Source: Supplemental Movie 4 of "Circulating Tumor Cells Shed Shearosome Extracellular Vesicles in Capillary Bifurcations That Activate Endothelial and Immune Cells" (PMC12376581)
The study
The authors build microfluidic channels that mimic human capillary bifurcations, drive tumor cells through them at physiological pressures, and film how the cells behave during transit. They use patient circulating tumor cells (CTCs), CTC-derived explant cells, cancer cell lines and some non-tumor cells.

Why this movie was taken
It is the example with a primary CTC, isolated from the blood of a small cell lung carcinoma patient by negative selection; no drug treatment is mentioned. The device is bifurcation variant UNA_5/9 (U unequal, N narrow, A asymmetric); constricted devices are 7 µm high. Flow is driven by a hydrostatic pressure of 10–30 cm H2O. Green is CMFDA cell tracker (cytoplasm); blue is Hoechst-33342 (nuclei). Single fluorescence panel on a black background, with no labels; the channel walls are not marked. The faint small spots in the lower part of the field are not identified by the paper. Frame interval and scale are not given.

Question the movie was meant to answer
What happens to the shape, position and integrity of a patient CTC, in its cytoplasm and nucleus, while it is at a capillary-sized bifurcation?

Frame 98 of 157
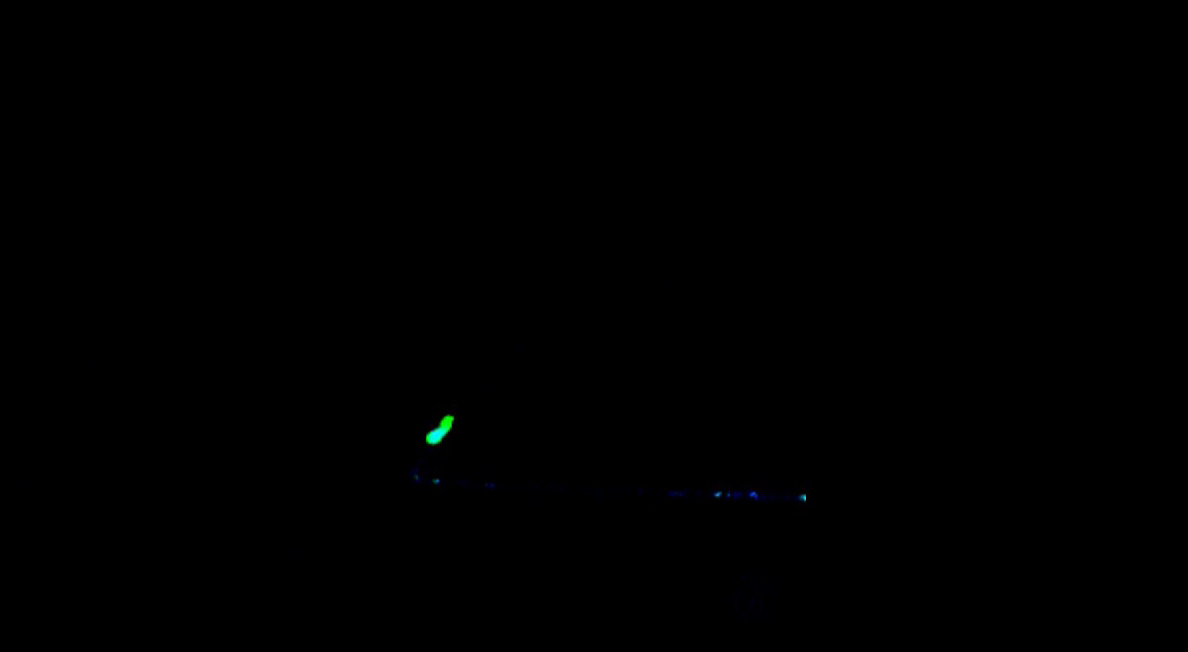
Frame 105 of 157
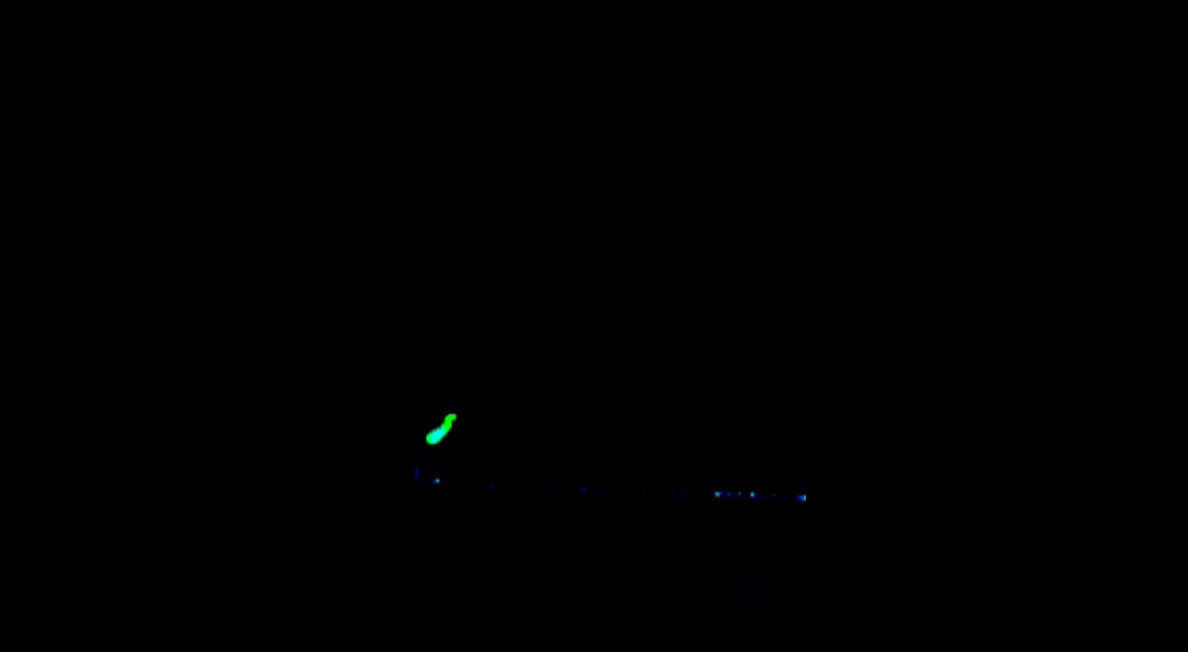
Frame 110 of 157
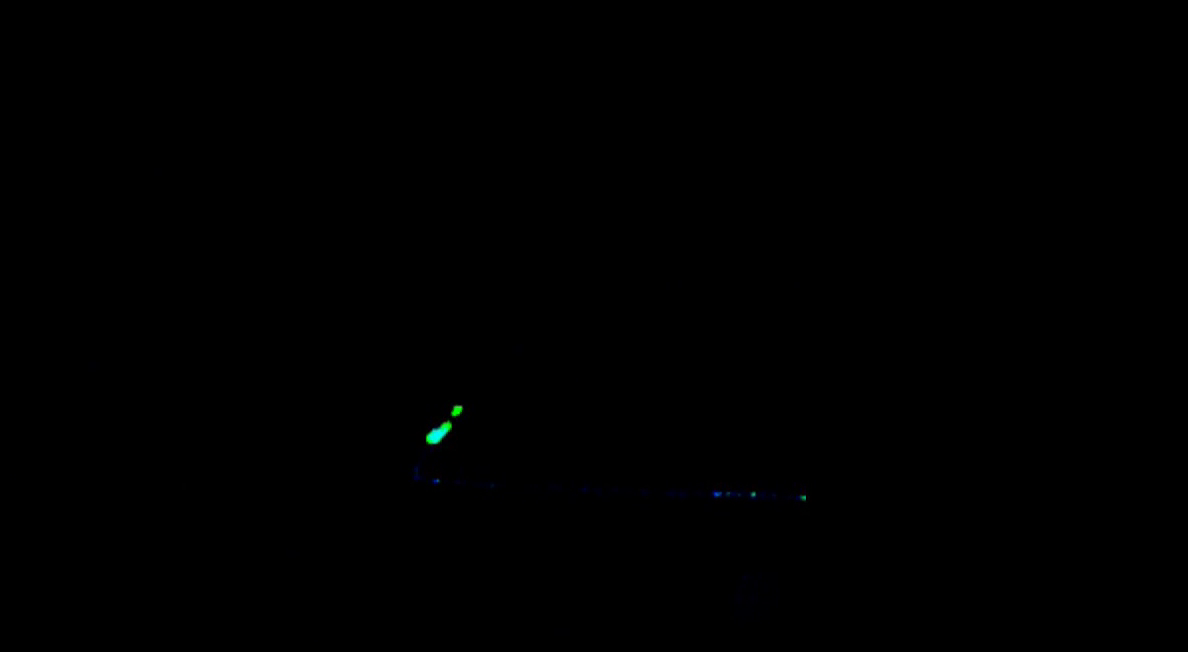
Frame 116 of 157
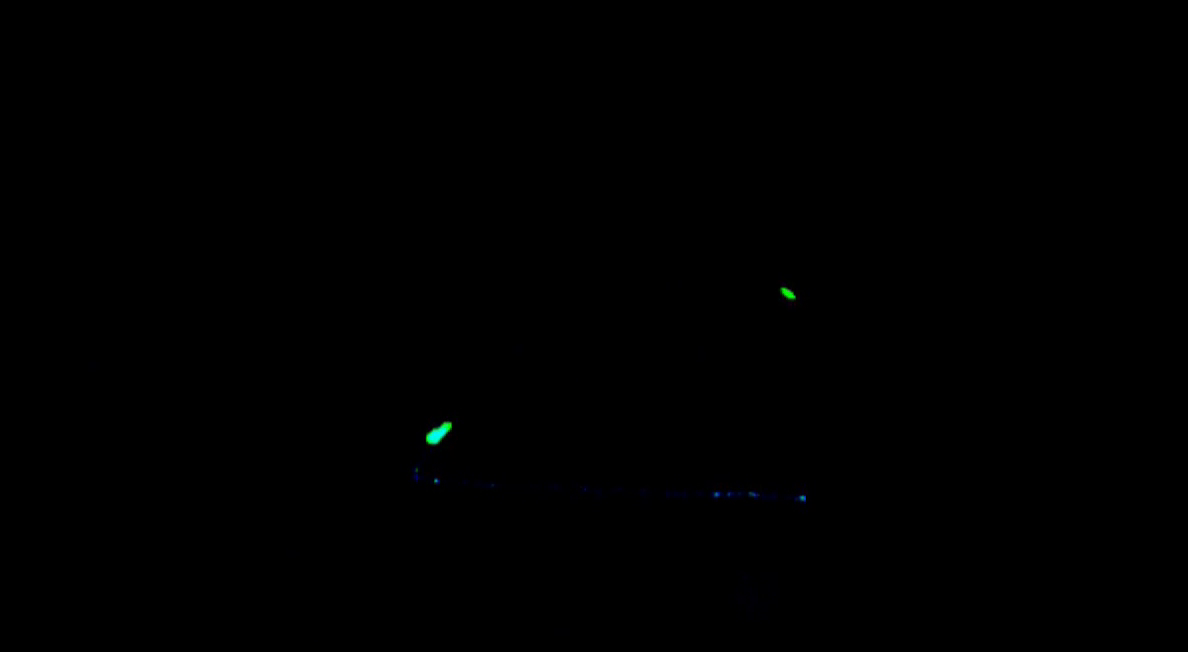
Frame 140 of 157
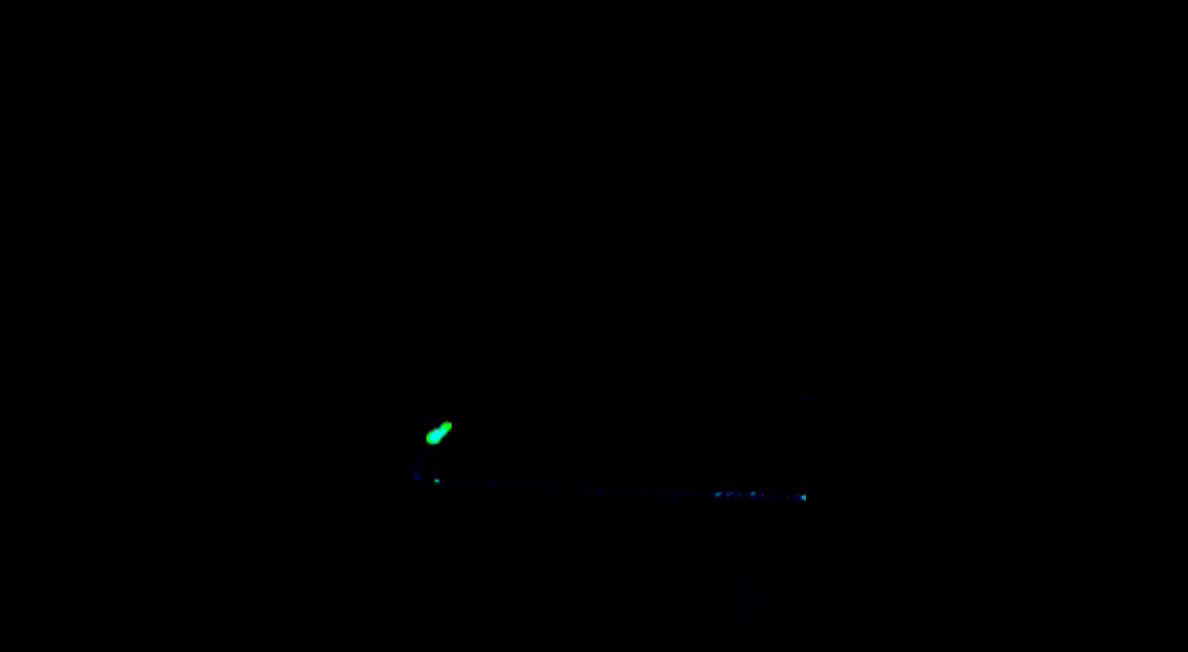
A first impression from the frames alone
A patient CTC sheds a nucleus-free cytoplasmic fragment while its nuclear body stays lodged. Frames: the lobe draws into a neck (105), a dark gap parts it from the body (110), and a CMFDA-bright piece without visible Hoechst appears far downstream (116). The body still holds Hoechst and CMFDA through 153. Inference: the cell divides mechanically into an anucleate fragment and a nucleated remnant, without obvious lysis. One confined primary cell could therefore seed two biologically different objects.

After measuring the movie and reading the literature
Patient blood cell sheds nucleus-free piece, stays stuck
In the one cell filmed, a cell from a lung cancer patient's blood, stuck in a capillary-sized channel, loses about a fifth of its visible area as a piece with no detectable nucleus while the part with the nucleus stays put; this is what the paper itself says the movie shows.

A cell from a small cell lung cancer patient sits wedged in a capillary-sized channel, nucleus at the rear and a nucleus-free lobe pointing downstream. Late in the movie the lobe thins, breaks off and is carried away, while the nucleated part stays. This is one cell and one event. What one film cannot test comes first: whether this is a tumour cell, whether the piece is sealed, whether flow is the cause, and whether either part survives.

The separation itself is there. The file repeats pictures, leaving about 25 distinct ones; the event takes four and the free piece is seen in two. The cell measures 412 px just before the split, then 326 plus 88 px, and the body stays at 330-340 px to the end. Blue/green is about 0.7 in the body and 0.13-0.15 in the piece; the piece's core has 12-14 grey levels of blue against about 160 in the body. That is slightly more than the lobe had before (7-8), so trace DNA is not excluded. Area alone would not be proof, since the non-shedding control cell of Movie S6 varies from 386 to 281 to 372 px; here the loss is permanent and the piece is visible.

Two of five other movies show the same with both dyes. In S2 the body falls from 3319 to 2576 px as a Hoechst-negative piece leaves; in S7 from 3283 to 2449 px, but that remnant then lyses. "Without lysis" therefore holds only for the eight pictures filmed here from separation on. S3 loses its branch tip in one step, yet has no Hoechst channel and no piece was caught; S1 could not be scored; S6 shows none.

The finding is the paper's own. Its abstract reports nuclei-free fragments shed by patient CTCs, the caption of this movie says so, and Figure 1 plots frequency, volume loss and residence time. Tumour identity rests on depletion of blood cells; marker scoring belongs to another arm, and monocytes also shed, so a leukocyte would look alike. That the two parts are lasting, biologically different objects is inference here.

Two details were not found in what I read: the visible cell lies inside one branch rather than straddling a junction or corner, as the shedding cells of S2, S3 and S7 do, and its remnant does not move on. S2's remnant also waits before leaving, so the second may be an early end of filming. Verdict: real, already reported, low added interest.

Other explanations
1) Separate small cell or debris passing behind. For: only two pictures show it free. Against: the lobe shortens exactly when the piece appears, the areas add up, the body stays smaller. 0.02.
2) Residual leukocyte. For: the imaged cells came from RosetteSep depletion, while CK/CD45 scoring belongs to a separate enumeration arm; THP-1 monocytes and macrophages also shed in this paper. Against: only the authors' label. About 0.2; the fragmentation stands either way.
3) DNA in the piece. For: blue slightly above the earlier lobe (12-14 vs 7-8). Against: under a tenth of body blue in the piece core, brighter at the rim, nuclear area unchanged. 0.05 for substantial DNA; trace DNA untested.
4) Lysis. Against: body green and blue steady to frame 153. But S7 shows a remnant that keeps its green at first and lyses later, so the absence of lysis holds only for the 8 pictures from separation to the end. 0.03 within the movie; later lysis is open.
5) Splice or display artefact. Against: the cell rear stays registered throughout and background spots recur in place. 0.01.

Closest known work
PMC12376581 (source, opened): same movie, same reading; it adds LEV criteria, uptake and viability. This is the nearest known paper, and nothing in the main finding remains new beyond it; only the two single-cell details under novel_case are left.
PMC11042361 (preprint of the source, opened by keyword passages): same claim in 2024, including patient CTCs.
PMC13197843 (same group, opened by passages): bifurcations split clusters into cells, not cells into cytoplasmic pieces.
Headley et al., ref. 7 of the source: the source says shedding was seen in vivo and attributed to shear; searched for, not found in the open library, not opened.
PMC13419584 (abstract only, not opened): anuclear neutrophil cytoplasts in lung capillaries; different cell, in vivo.

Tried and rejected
Unbrightened crop missed the cell (wrong coordinates). Every video frame as a time point: rejected, pictures are held for 4-7 frames. Blue in the piece as a nucleus: rejected, core 12-14 grey levels. Thin tail to the junction: not found at display depth. Free piece in S3: not detected, so S3 is no longer counted as a repeat. Area loss as a sufficient sign of shedding: rejected, because the S6 control varies as much transiently. Micrometres, speed and shear: not calculated, scale and interval missing.

